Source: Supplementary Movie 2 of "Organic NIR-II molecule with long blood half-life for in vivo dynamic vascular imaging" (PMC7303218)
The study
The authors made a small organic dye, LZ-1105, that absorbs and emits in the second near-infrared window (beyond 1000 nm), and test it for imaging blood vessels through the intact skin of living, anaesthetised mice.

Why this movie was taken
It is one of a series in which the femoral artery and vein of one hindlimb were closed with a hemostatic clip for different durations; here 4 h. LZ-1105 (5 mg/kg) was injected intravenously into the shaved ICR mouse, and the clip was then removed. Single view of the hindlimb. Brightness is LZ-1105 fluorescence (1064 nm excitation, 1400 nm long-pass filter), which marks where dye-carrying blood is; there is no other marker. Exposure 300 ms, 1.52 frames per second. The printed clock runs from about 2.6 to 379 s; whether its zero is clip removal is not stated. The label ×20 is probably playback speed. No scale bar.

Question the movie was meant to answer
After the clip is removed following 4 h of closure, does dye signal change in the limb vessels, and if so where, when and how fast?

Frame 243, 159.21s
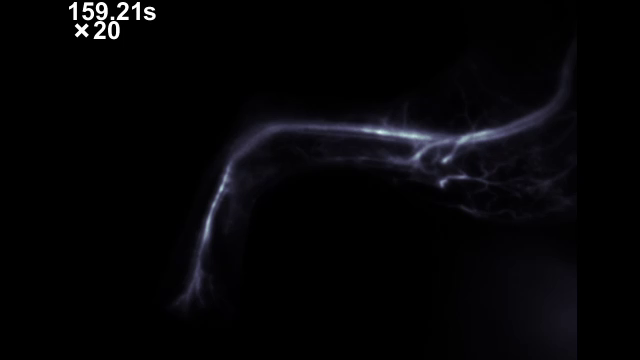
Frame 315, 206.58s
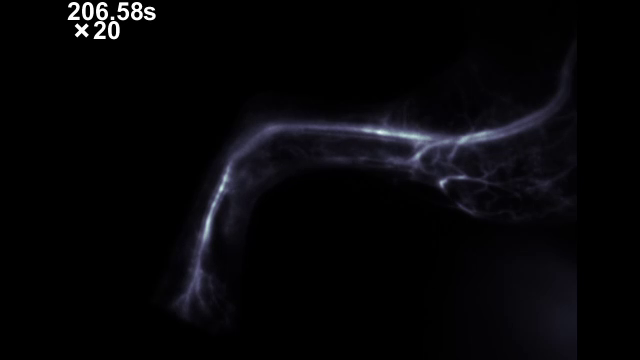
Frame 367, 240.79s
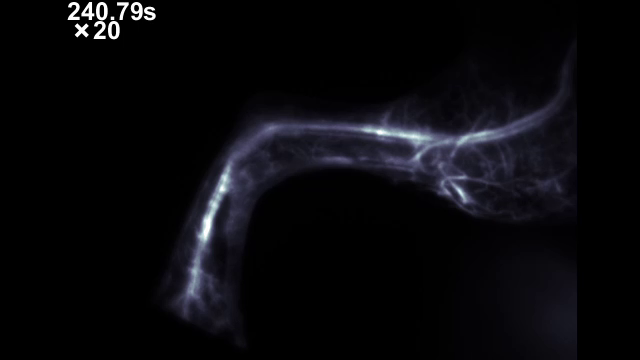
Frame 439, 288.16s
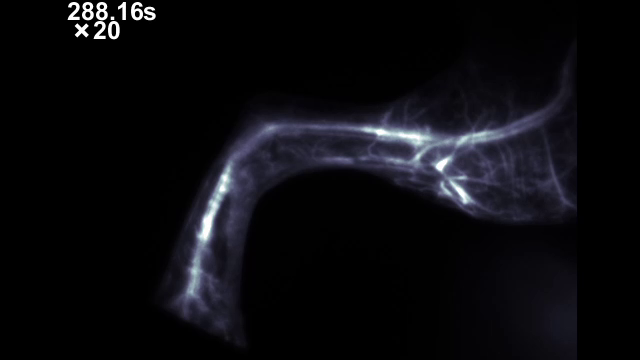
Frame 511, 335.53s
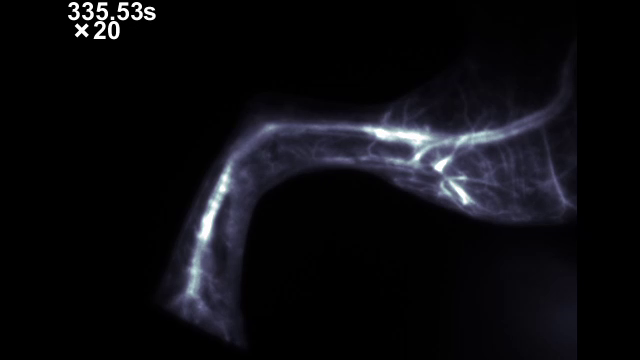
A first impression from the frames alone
Microvascular signal rises in one limb-wide step minutes after the conduits filled. Seen: the conduit reaches the foot by about 112 s, but tissue signal stays low until about 205 s. Foot, shank and thigh then brighten together, fastest near 220 s (measured in the notes), while the trunk gains less and slightly later. Known: transit from the trunk should reach proximal tissue before the foot, so simultaneity argues against a moving front. Inference: a shared change in driving pressure or resistance, such as release of spasm, conducted dilation, a change in anaesthesia or arterial pressure, or a sudden opening of venous outflow. The last is worth separating out, because the short branch had already cleared. Release of an outflow block would let every bed fill at once without any arteriolar event.

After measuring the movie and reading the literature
Leg tissue brightens abruptly after main vessels fill
In two of three mice whose leg vessels were unclipped and whose movies could be judged, dye filled the main vessels first and the surrounding leg tissue then abruptly began to brighten faster; the cause was not tested.

No test of cause was possible: there is no pressure, flow or raw timestamp record, and the paper's own time labels disagree with the movie clock. What can be said is what the pixels show.

After a 4 h closure, dye reaches the foot through the main conduit by about 110 s, yet tissue stays dim. It then brightens abruptly faster, not in one step but in two. Near frame 300 (about 197-200 s) the distal leg speeds up fivefold, 0 of 117 blocks slowing, while dorsal thigh and iliac segment hardly respond. That fades. At frame 327 (214.5 s) all limb sectors speed up again; 2-10% of blocks slow, against 18-25% at a reference time with no event. Times are weakly earlier distally (rho -0.37), though scattered and late at the tip. This does not fit a front spreading from the trunk, but neither is it strict simultaneity.

It is not a brightness setting or a jump cut: tissue rises two- to fivefold, the iliac and mid-conduit about 1.2-fold, body glow almost nothing, with no level jump or limb motion. Against a clean split between conduit and tissue, the shank conduit also rises 2.3-fold.

Of three usable mice, two show an abrupt acceleration. The 1 h mouse has one kink at about 58 s, after a plateau, an earlier rise and handling movement. It shows no distal-first order (rho 0.08), so the two-stage, far-leg-first pattern rests on one mouse. The 8 h mouse shows no kink at coarser sampling, and the 12 h mouse has too little signal.

The best reading is a shared change in limb flow. In Movie 2 a blunt side branch empties just before the first kink and a new branch fills after the second, which suggests an outflow path opening. Vessel identity is inferred, and ordinary venous filling, systemic pressure and anaesthesia remain live. So does a changed frame interval: Supplementary Fig. 48 labels as 154-195 s what the movie clock puts at about 215-253 s. Uneven slope ratios argue against simple time compression without excluding it.

The paper measures only moving fronts; Fig. 3b straddles the tissue change without comment. PMC2626246 already shows delayed, uneven tissue dye in ischaemic mouse limbs. What is left as new is the abruptness, in two of three usable mice. Raw timestamps, pressure recording and artery-only versus vein-only clips would decide.

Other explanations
Ordinary arterial-capillary-venous filling (about 20%): for, veins and tissue should follow conduits, new branches appear, shank conduit brightens and widens; against, slope change within about one frame over many beds.
Systemic pressure, anaesthesia or operator event (about 13%): for, same kind of kink in the 1 h mouse, right edge responds, Movie 1 handled earlier; against, body glow flat and no motion in Movie 2. The glow is diffuse, so a weak control.
Time-axis artefact, frame interval changed while the clock counts frames (about 14%): for, by eye Supplementary Fig. 48 labels as 154-195 s images that the movie clock puts at about 215-253 s, and the figure series begins close to the frame-327 kink; Fig. 3b at 4.5 and 6.5 min resembles earlier movie times; slopes rise together everywhere. Against, uniform compression needs one ratio, but medians are 2.0 mid, 2.5 distal, 3.1 proximal (overlapping IQRs), knee 0.94, dorsal thigh about 8, body glow slows, and Fig. 48 runs at roughly the movie's rate. Movie 1 agrees with Fig. 47 times. Raw timestamps are needed.
Camera gain or laser (about 3%): against, uneven ratios and flat body glow.

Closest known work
Nearest opened: PMC2626246 (passages). Same: dye arrival in ischaemic mouse hindlimb tissue is delayed and differs between regions. Different: permanent ischaemia, ICG, mostly 20 s sampling, no abrupt limb-wide acceleration in the passages read. Left as new: the abrupt onset of tissue acceleration after clip release, seen in 2 of 3 usable mice.
PMC7303218 (source, opened): same movies; conduit and branch fronts only.
PMC2584041 (abstract only): rat hind-paw ischaemia-reperfusion with vasospasm and capillary slow flow/no-reflow; known kind, no limb-wide movie.
PMC10942987 (abstract only): failed microvascular return after recanalisation in brain.
Seven searches found no match; the search covers titles and abstracts of open papers only.

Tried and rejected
Global gain or laser step: rejected. Splice with missing frames at 327: no level jump. Limb motion: <=0.06 px. Codec refresh: blurs the 300 onset, cannot make 327 or Movie 1 frame 89. Trunk-to-foot front: order weakly the reverse in Movie 2, flat in Movie 1. Uniform time compression: regional ratios argue against it, but clock disagreement with the figures is unresolved. Dropped claim: longer wait with longer closure (two mice only, one moved). Edge-trace scatter nearly doubled after 327 (0.132->0.243); a change of acquisition there is not excluded. Cannot be run here: raw timestamps, pressures, laser speckle, vasodilator, artery-only versus vein-only clip.

